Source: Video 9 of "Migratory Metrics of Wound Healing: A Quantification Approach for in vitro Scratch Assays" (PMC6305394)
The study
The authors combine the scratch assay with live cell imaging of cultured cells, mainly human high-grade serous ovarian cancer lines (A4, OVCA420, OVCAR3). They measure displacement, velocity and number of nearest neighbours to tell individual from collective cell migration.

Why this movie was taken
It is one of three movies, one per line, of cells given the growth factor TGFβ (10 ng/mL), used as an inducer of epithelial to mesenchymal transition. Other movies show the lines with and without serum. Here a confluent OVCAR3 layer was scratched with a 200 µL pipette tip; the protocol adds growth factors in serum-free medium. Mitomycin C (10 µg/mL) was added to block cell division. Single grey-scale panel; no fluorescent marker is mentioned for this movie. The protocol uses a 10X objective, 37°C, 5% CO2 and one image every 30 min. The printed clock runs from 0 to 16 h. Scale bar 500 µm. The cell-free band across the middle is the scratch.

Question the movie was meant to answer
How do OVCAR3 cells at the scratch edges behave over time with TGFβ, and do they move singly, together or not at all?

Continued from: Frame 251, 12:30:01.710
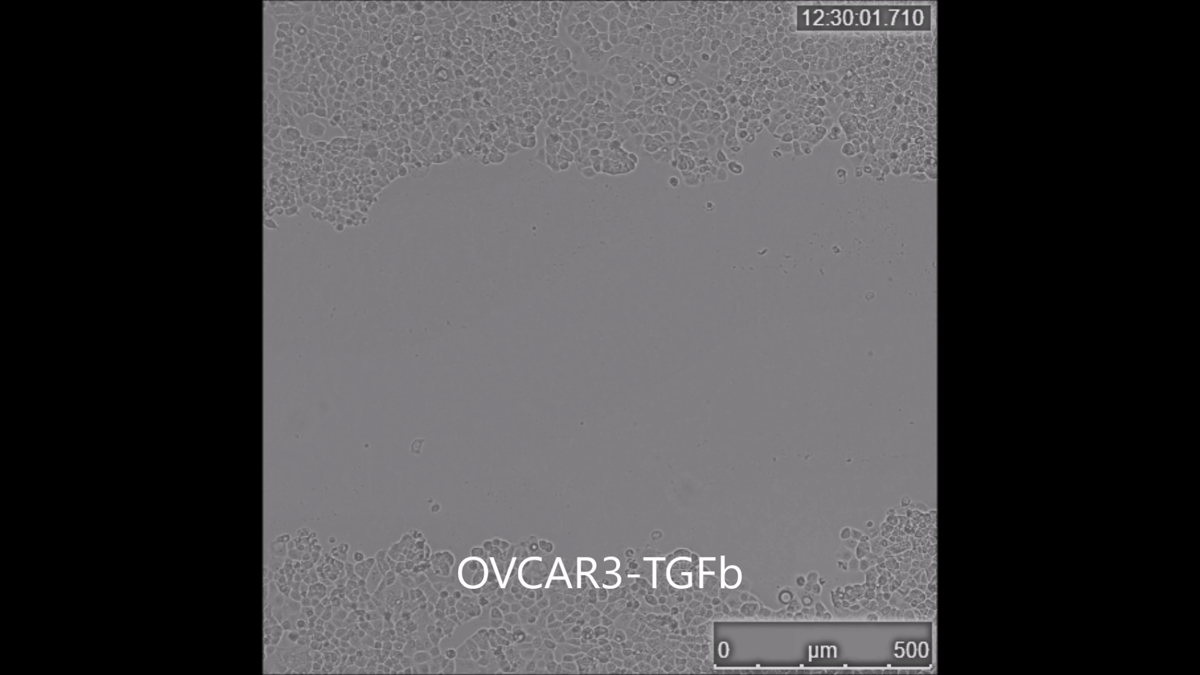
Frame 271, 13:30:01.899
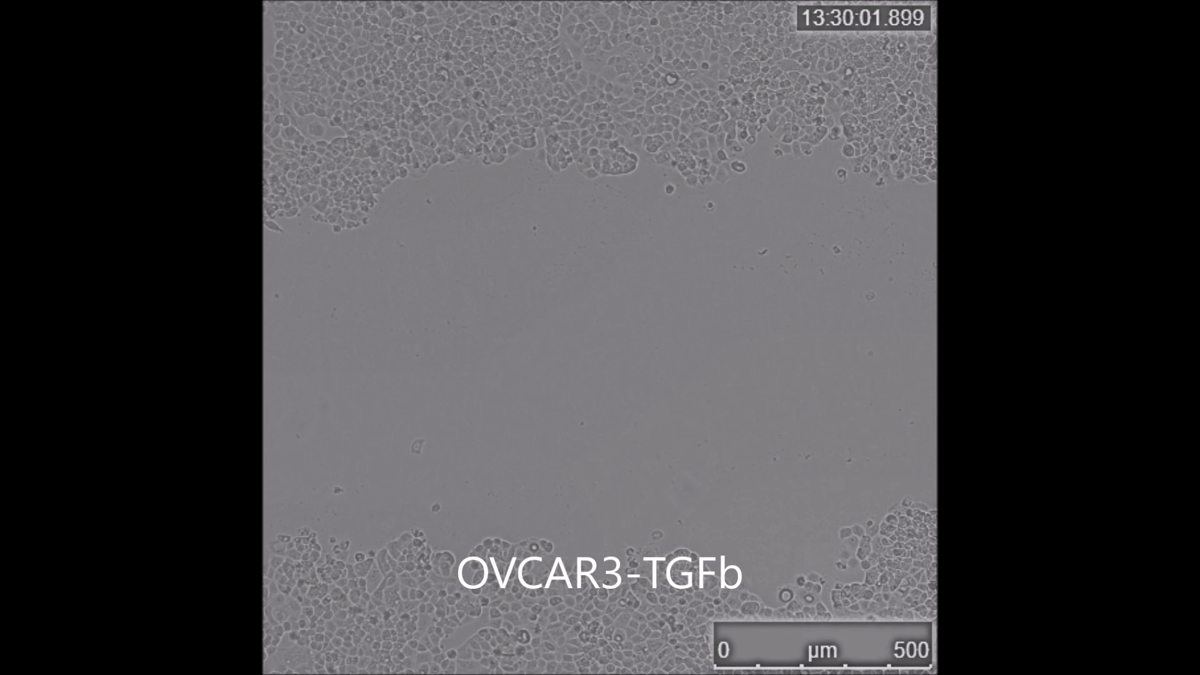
The OVCAR3 sheet largely holds its line at 13.5 h, and one cell at the upper margin still probes the bare substrate. The tapered cell beside the large lobe, at the limit of the field, draws out further over the hour, and its pointed end reaches roughly 15 µm farther. This strengthens the case for polarised protrusion and adhesion, probably driven by actin. It is still one cell without followers, and its shape alone cannot establish TGFβ-driven EMT.

Farther along, the rounded cell just clear of the margin moves about 20 µm away from it, in small outward steps. It stays round with no visible protrusion, so although the pace is within reach of crawling, slow drift of a shed cell is the likelier reading.

Nearby, edge cells pull into a rounder knot, as cohesion and cortical tension would produce. The passenger beside the lower margin stays put and unspread. Both fronts move by less than 10 µm in this hour, so most cells remain bound to their neighbours, with rare individual departures and no visible surge of the sheet.

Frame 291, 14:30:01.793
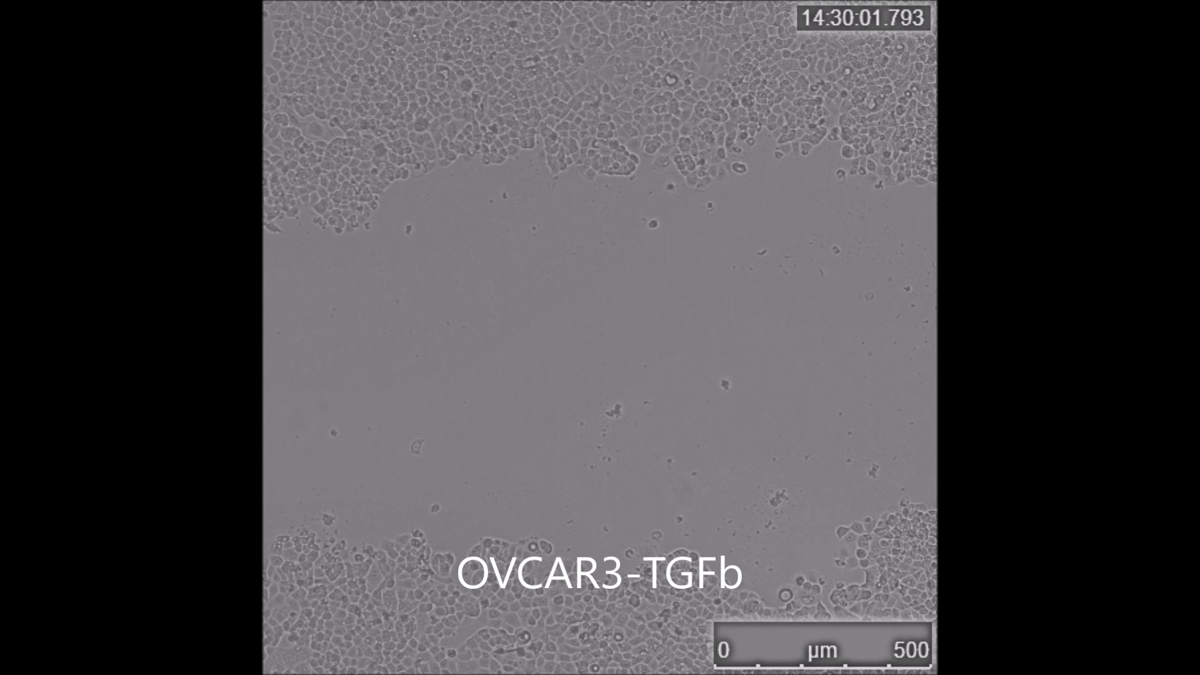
The OVCAR3 sheet still leaves the wound open at 14.5 h, and the most obvious new movement is passive. The rounded cell clear of the upper margin appears to jump about 80 µm in half an hour, then nearly stops, staying round throughout, while a smaller body appears behind it. Other unattached bodies in the wound drift the same way, toward the lower margin, while several bodies on the bare surface stay put. A shared direction points to flow or settling in the medium, not independent motility.

Irregular clumps also appear in mid-wound without a path from either edge, probably loose aggregates that would inflate single-cell counts.

The tapered edge cell stops advancing: its tip stays in place or withdraws a few micrometres, so its protrusion was not sustained. In a notch of the upper edge, a thin, faint cell spreads clear of its cluster and edges out roughly 15 µm. Behind the margin, the largest internal hole is down to about a tenth of its first area as its rim cells meet.

With TGFβ, then, there is still no convincing mesenchymal escape. The fronts creep by only micrometres per hour, probably because adhesion keeps most cells in place.

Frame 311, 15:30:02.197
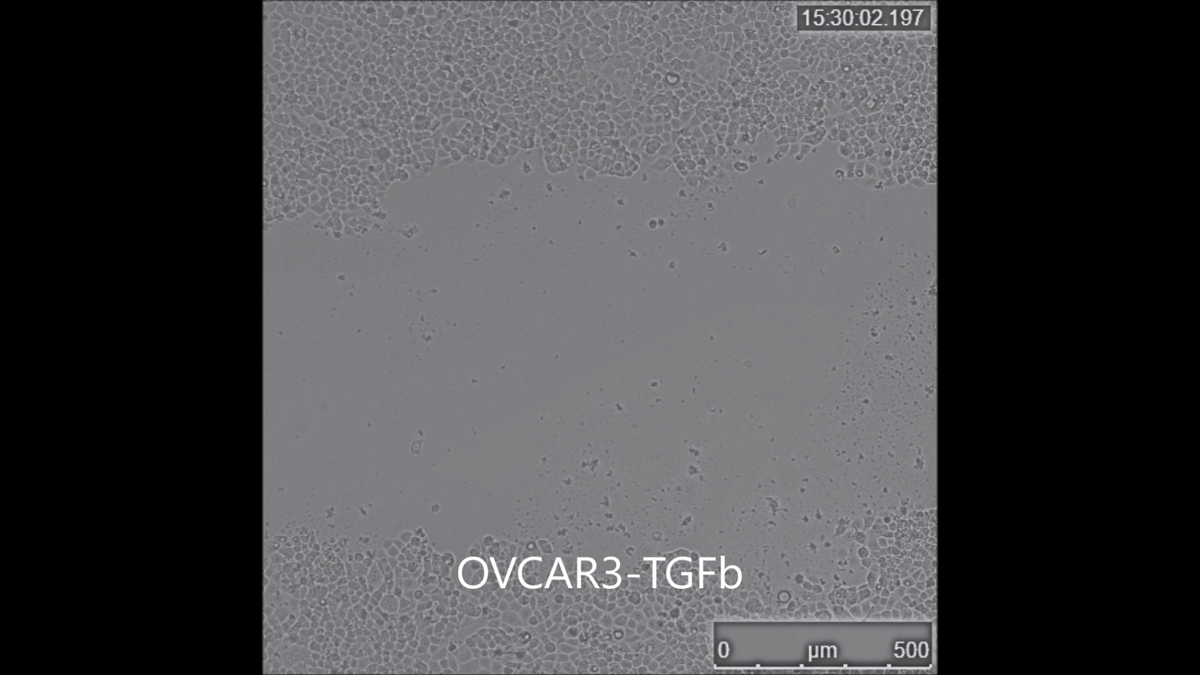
The OVCAR3 sheet neither closes the wound nor scatters at 15.5 h. Both fronts keep their lines to within about a cell diameter over this hour, and their cells stay packed.

The tapered cell at the limit of the field is still present at 15 h but no longer visible half an hour later. It may have retracted, detached or moved out of view, so this candidate migrant made no lasting advance. An outer cell of a lower clump looks thinner and more angular, but nearby particles blur its outline and no neighbours follow.

Meanwhile, fine particles and irregular aggregates multiply across the bare substrate, densest at one end of the wound and near the lower margin. They are not migrating cells. Their number in the middle of the wound rises from about 35 to over 200 in the hour, more than doubling each half-hour, with no mass lysis of cells to supply them. Microbial growth would give such a rise; settling precipitate or debris cannot be excluded. The earlier round passenger remains unspread. Persistent adhesion or weak protrusion still explains the slow sheet, with no convincing TGFβ-driven EMT.

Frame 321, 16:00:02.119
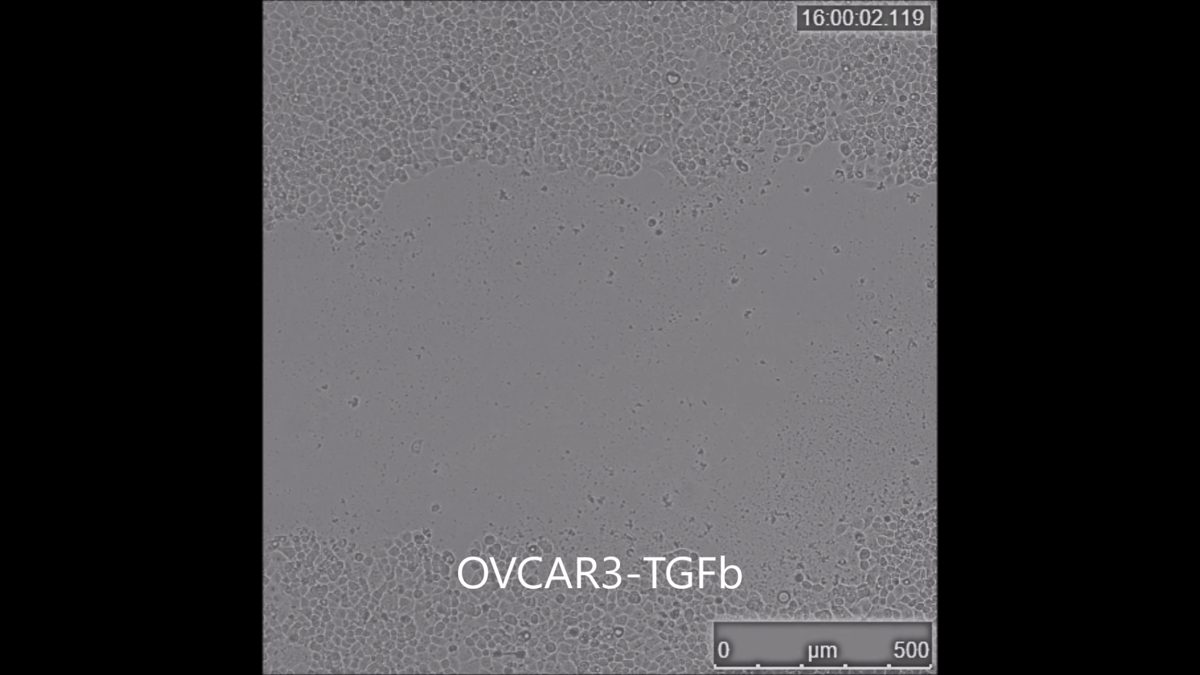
The OVCAR3 sheet ends the 16 h record with its wound open: both fronts keep their lines in this last half hour, and the cells behind them are packed as a nearly continuous layer of polygons, with the earlier internal holes almost gone. Many of these cells have rounder outlines and brighter borders than a few hours before, perhaps from crowding or stress, though a small focus change could add to it. The outermost cell of the lower clump is now clearer of particles and proves thin and tapered, but it has not moved far and still touches its neighbours. In a notch of the upper edge, a thin cell shows a broad, curved front. A few cells can therefore spread, but none draws the sheet forward or crawls away.

Fine, fairly uniform particles multiply sharply across the wound, while many larger aggregates change position. With no matching cell lysis, microbial growth is a likely source, though settling precipitate remains possible. Either could affect late cell behaviour, but the fronts were already slow before the particles appeared. Over 16 h, these cells show a slow, uneven, cohesive creep and no EMT-like scattering. This movie alone cannot tell what TGFβ contributed.

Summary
OVCAR3 cells behave as a cohesive carcinoma epithelium: adhesion between neighbours, probably cadherin-based and coupled to actomyosin, outweighs most cells' drive to crawl. At 0 h the scratch leaves ragged margins of rounded, heaped cells and small holes in the sheet behind them. Both margins then creep forward too slowly to stand out between neighbouring time points: by 14 h the upper edge has gained about 7–50 µm depending on place and the measured parts of the lower edge about 25–30 µm, narrowing the wound by only 7–10%. Clumps flatten into a smoother front, and internal holes shrink slowly to 9 h, faster afterwards, and are almost filled by 15–16 h. At the lower clump one edge cell spreads a broad front at about 10 µm/h from 2 to 7 h, rounds up by 9 h and most likely divides by 10 h, so mitomycin C did not stop every division; cell number in the sheet stays nearly constant, so spreading and cohesive movement remain the main cause of the creep. Rounded cells come loose, notably at 7.5–11 h, but drift rather than crawl. A tapered edge cell at 12.5–13.5 h does not persist. Particles spread through the still-open wound after 14 h.

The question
The movie answers the behavioural part fairly clearly and the TGFβ part hardly at all, so partly overall. OVCAR3 edge cells mostly stay together; their net movement is a slow, uneven, cohesive creep, about 2 µm/h on average and up to about 3.5 µm/h, at both margins, with at most a brief local leader at the lower clump (2–8 h). The 0 h and 14 h frames show this best, since fixed marks on the substrate rule out field drift. Convincing single-cell migration is absent: 9–11 h shows a fast round passenger, and 13.5 h a briefly protruding edge cell. No sustained EMT-like scattering appears. In the authors' OVCAR3 movies without serum and with serum the wound also stays open for 16 h with cohesive edges moving by similar tens of micrometres, but those layers start sparser, so no TGFβ effect can be claimed or excluded. In another study, 10 ng/mL TGFβ improved OVCAR3 scratch closure by 72 h while cells kept their epithelial shape and E-cadherin (PMC4180856), so 16 h may simply be too short. Serum-free medium and mitomycin C could also limit movement.

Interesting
First, cells largely filled the internal holes (0, 9, 14.5 h) while the wide wound stayed open. Surrounding cells may close small gaps by spreading or by a contractile actin ring, which in keratinocytes can close small gaps without lamellipodia (PMC4309897). I am fairly sure of the filling, unsure of the mechanism. Test: make holes of defined size, image actin and myosin, and inhibit Rac or myosin separately.

Second, fine particles go from sparse at 13.5 h to abundant at 16 h, more than doubling each half-hour up to 15.5 h, without visible mass lysis and with no such rise in the other two OVCAR3 movies. Microbial growth is plausible, and precipitate or debris remains possible; my confidence is moderate at best. Test: culture and DNA-stain the medium, and image cell-free wells with the same additives.

Third, a round cell crossed the wound at up to nearly 10 µm/min, and other bodies drifted the same way. Passive transport is likely and would inflate single-cell velocity; I am fairly confident. Weakly held cells might still be viable and able to reattach. Test: add inert beads to map flow, and stain shed cells for viability and integrin adhesions.

